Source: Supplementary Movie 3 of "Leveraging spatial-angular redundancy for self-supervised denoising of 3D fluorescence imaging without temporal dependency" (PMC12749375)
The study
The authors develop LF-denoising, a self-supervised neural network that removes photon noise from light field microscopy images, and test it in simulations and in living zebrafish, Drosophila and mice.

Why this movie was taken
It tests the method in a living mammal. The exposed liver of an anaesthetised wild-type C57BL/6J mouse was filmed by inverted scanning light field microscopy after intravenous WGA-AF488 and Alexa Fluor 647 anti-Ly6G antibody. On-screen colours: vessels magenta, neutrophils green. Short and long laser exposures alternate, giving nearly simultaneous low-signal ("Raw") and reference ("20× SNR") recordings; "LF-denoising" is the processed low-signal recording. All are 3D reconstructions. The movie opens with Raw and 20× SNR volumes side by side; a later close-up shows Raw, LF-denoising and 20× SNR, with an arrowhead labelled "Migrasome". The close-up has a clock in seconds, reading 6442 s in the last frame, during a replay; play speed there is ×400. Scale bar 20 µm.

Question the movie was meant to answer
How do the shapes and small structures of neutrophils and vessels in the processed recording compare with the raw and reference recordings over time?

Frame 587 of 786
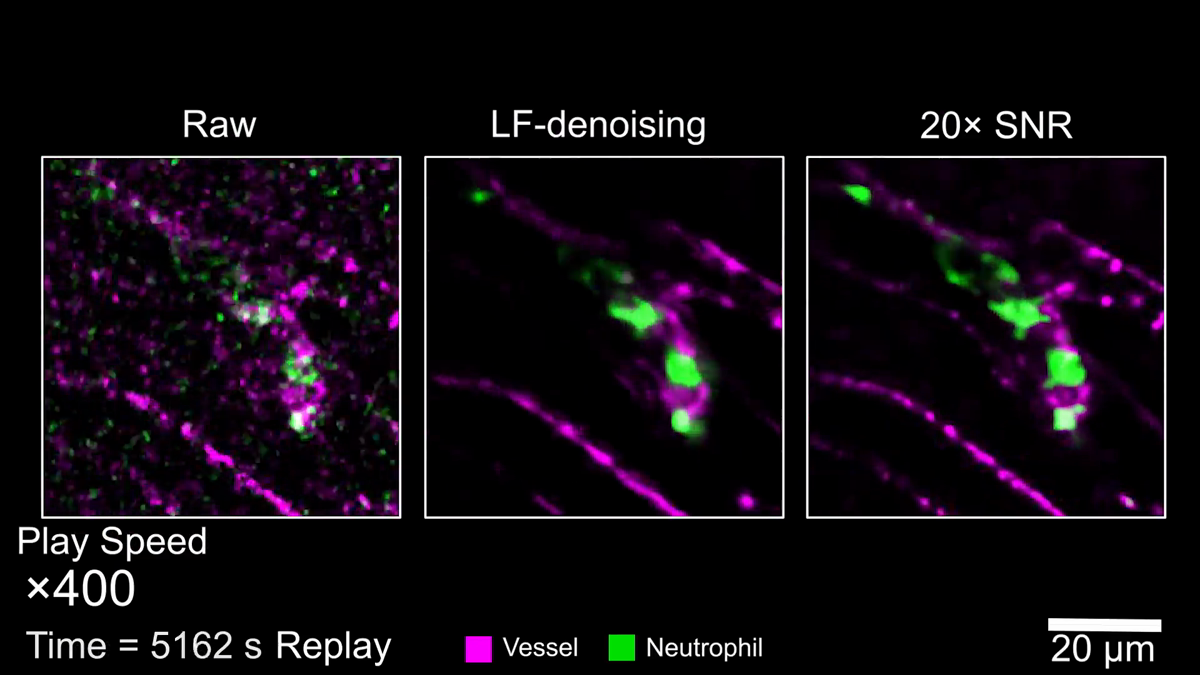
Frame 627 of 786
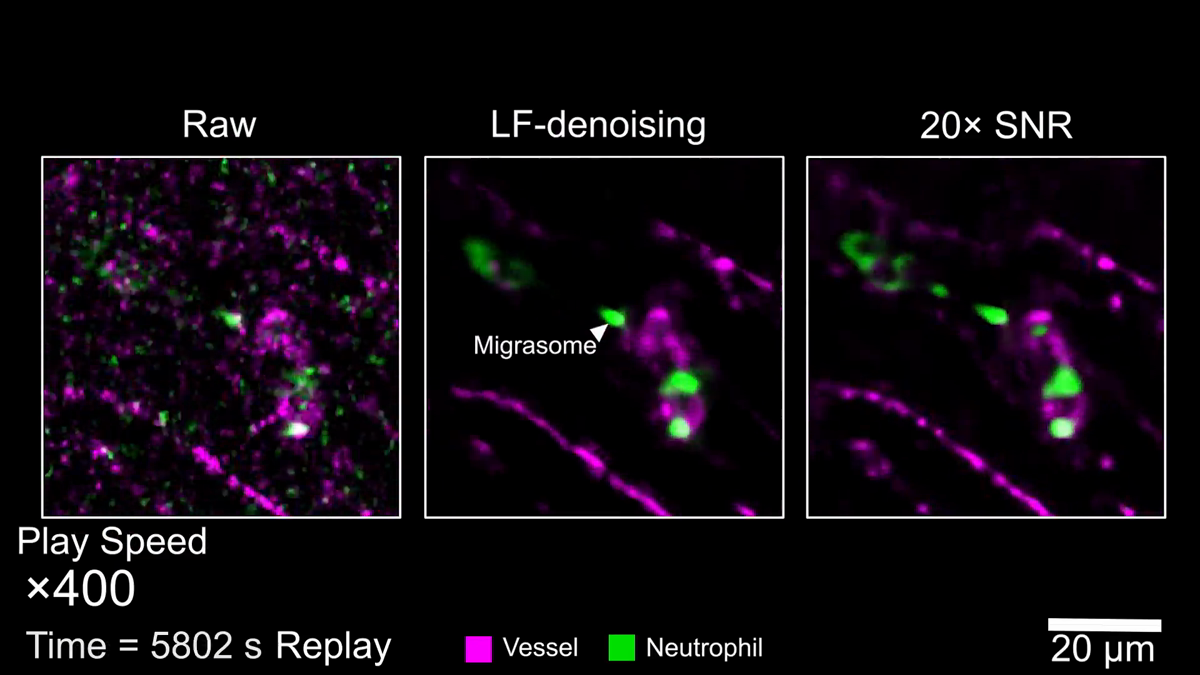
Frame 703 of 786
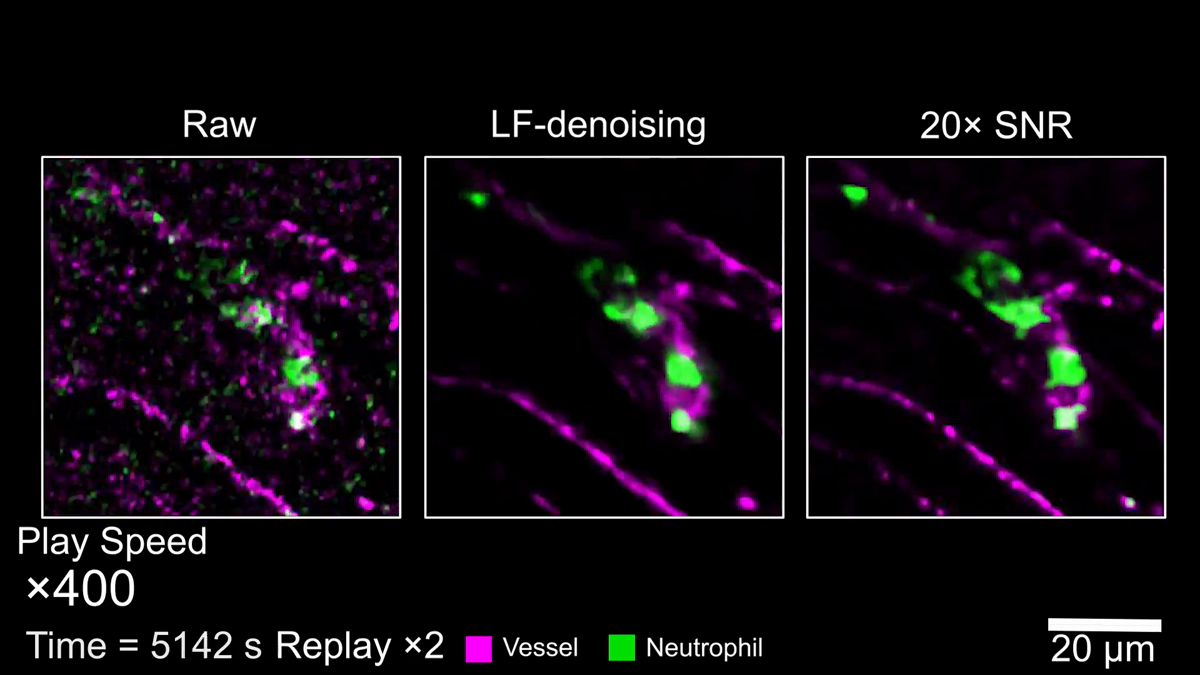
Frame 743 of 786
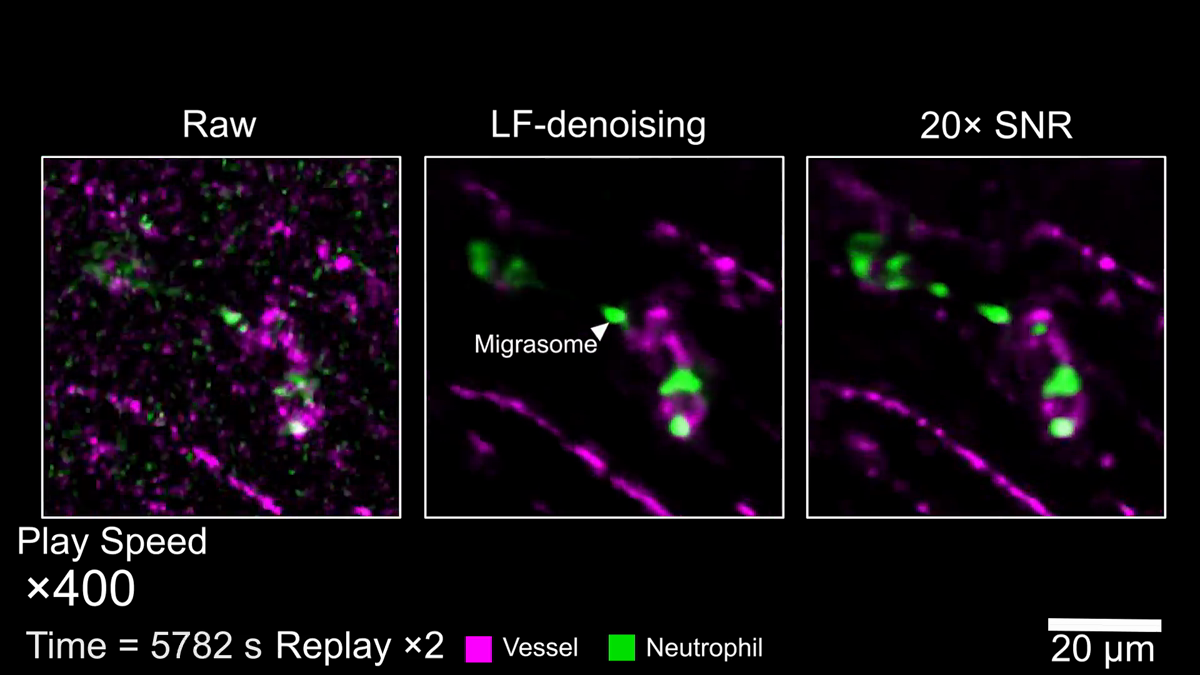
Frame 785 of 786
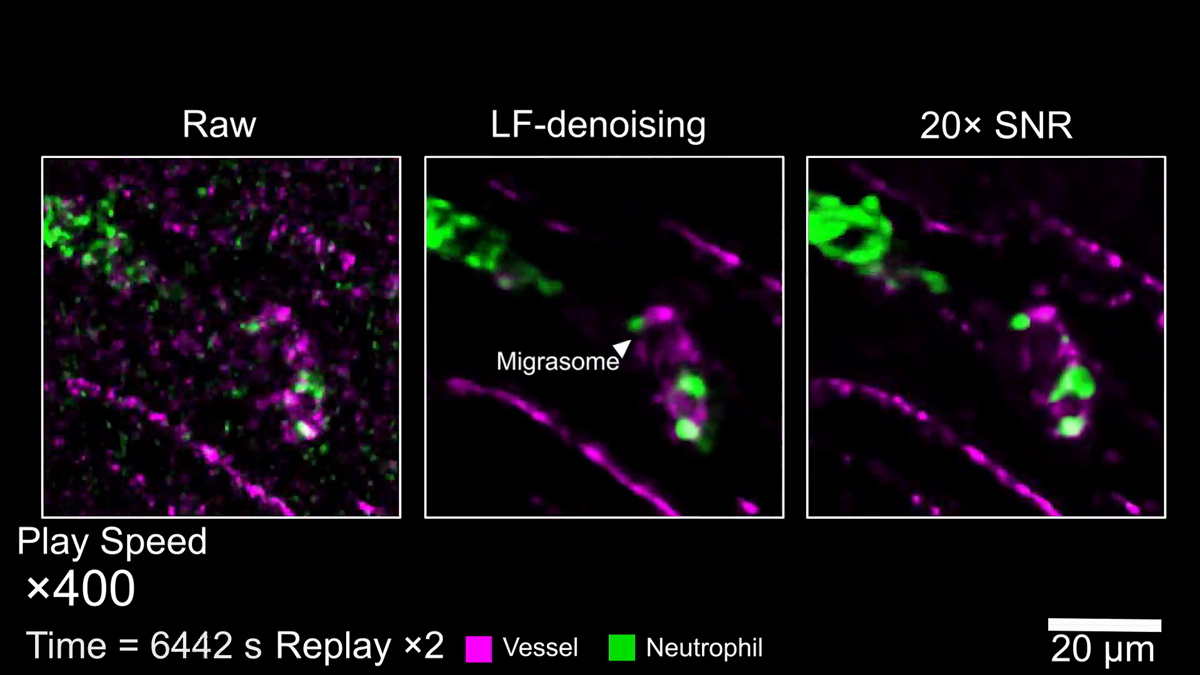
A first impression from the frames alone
A WGA-bright knob meets the returning remnant, which then looks smaller: possible capture by a clump cell. Seen: at about 5922-6022 s the remnant stands clear of the clump. By 6242 s it lies against a WGA band, by 6342 s it touches a bright WGA knob at the clump's tip, and at 6422-6442 s it is smaller in both the denoised recording and the reference. The clump's tip is fan-like earlier (5342-5462 s) and more compact late. Known: Kupffer cells line sinusoids and take up blood-borne particles and cell debris. Inference: a process of a lectin-loaded macrophage could have pulled the remnant back and begun to take it up. This competes with elastic tether recoil as the cause of the return. A depth change could also shrink the remnant.

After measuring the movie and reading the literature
Neutrophil fragment drifts back to a stationary clump
In the one event filmed, a fragment left by a neutrophil in a mouse liver vessel moves back about 4 µm until it appears to touch a stationary lectin-bright spot and looks smaller, but a bright round fragment is still there 13 minutes later in the paper's figure, so nothing shows that a cell reached out and ate it.

What cannot be tested comes first: no macrophage label, no internalisation marker, no depth information, and one event in one mouse. Cause is therefore untested throughout.

In this living mouse liver, a crawling neutrophil leaves a Ly6G-bright remnant, arrowed "Migrasome", beside a lectin-bright clump. The first reader saw the remnant return, touch a lectin-bright knob and shrink, and suggested that a macrophage process pulled it back and began to take it up.

The return is seen. In the reference recording the gap closes from 6.6 µm at about 6030 s to 1.4 µm at 6190 s and to one pixel from about 6360 s. Vessel and clump landmarks do not share this motion. In the denoised panel the gap is smallest at 6379 s and then widens to 0.89 µm as the remnant fades, so lasting contact rests on the reference panel alone.

The knob does not reach. It stays within about 1 µm of its place on the clump from 5684 s and was bright near 5780 s, before the return. It fades and reappears with a focus excursion around 5900-6030 s, which also covers the supposed compaction of the tip.

The shrinkage is measurable: final area is about half the peak at every threshold. Clump landmarks brighten meanwhile, and focus-matched signal ends near 0.6. That counts against a single shared focus shift. A remnant at a different depth would fit, since its signal runs opposite to the clump's, but depth was not measured and real loss is possible. Magenta inside the remnant does not rise after contact.

The source figure adds later evidence. At 7220 s, 13 minutes after the movie ends, Fig. 5d shows a compact green body, still labelled "Migrasome", at the clump tip in both panels. If it is the same body, it was not lost in that time. It appears closer to the clump, which leaves adhesion open; it might instead be another tip punctum. The paper describes migrasome formation only, and the supplementary figure cited for this experiment is a timing diagram.

The nearest paper opened, PMC10897202, already reports neutrophil vesicles engulfed by labelled Kupffer cells in liver. What is left as new is one short return to a fixed spot, cause unknown.

My conclusion: 1 of 1 event shows a return and apparent contact, with a stationary knob and an ambiguous late dimming. Pull-back and uptake by a clump cell are not supported.

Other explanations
1. Adhesion or capture by a macrophage or endothelial surface, without shown uptake: about 25%. For: contact in the reference panel from about 6360 s; green body against the WGA cap at 7220 s; Kupffer cells engulf neutrophil vesicles in liver. Against: no macrophage label; no moving process; LF-denoising gap widens again.

2. Active pull-back by a reaching process, then uptake (first reader): about 5%. For: return, contact and signal loss coincide. Against: knob does not extend, magenta in the remnant does not rise, a discrete body persists in the figure. Internalised cargo can stay bright, so uptake is not strictly excluded.

3. Artefact of focus, deconvolution or denoising for the whole event: about 10%. For: single displayed depth, large focus excursion, panels disagree on final size and gap. Against: both panels show the approach, about 4 µm relative to local landmarks. A depth-dependent tilt or parallax cannot be fully excluded.

4. Bleaching or display rescaling: negligible. Clump landmarks brighten while the remnant dims and vessel brightness is steady.

5. Identity swap at 7220 s: the labelled body could be one of the Ly6G puncta already on the clump tip at 5340-5650 s. Not excluded; it would weaken the persistence argument but not support uptake.

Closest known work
Nearest: PMC10897202 (opened passages): intravital mouse liver, Ly6G and F4/80; endogenous neutrophil vesicles seen engulfed by Kupffer cells, injected vesicles mostly phagocytosed within 5 min. Same: organ, neutrophil vesicles, proposed fate. Differs: macrophages are labelled there. Left as new: only the short return of one remnant to where it had been pulled from, cause unknown.

PMC11994454 (opened passages): NK-cell migrasomes retained in labelled macrophages in spleen; neutrophil retractosomes in liver with Ly6G/WGA. Differs: cell type and organ for delivery.

PMC11251984 (opened passages): neutrophil migrasomes in liver, same labels; question is coagulation.

PMC7806483 (opened passages): THP-1 macrophages take up neutrophil trails in vitro.

PMC10172145 (opened passages): neutrophil retraction fibre in moving mouse liver; no capture in the passages read.

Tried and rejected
1. Moving knob process: rejected.
2. Whole-field drift as cause of the approach: rejected.
3. Bleaching or display scaling: rejected.
4. One common defocus as full cause of shrinkage: not sufficient, 0.58-0.60 remains after matching.
5. Rising magenta overlap as sign of uptake: not found.
6. Threshold choice as cause of the shrinkage: rejected, ratio 0.50-0.54 at four thresholds.
7. Knob tracking before about 5684 s, and in the first play before frame 541, is unreliable and not used.
8. Repeat in Movie 2: no WGA clump, single colour, cannot test.

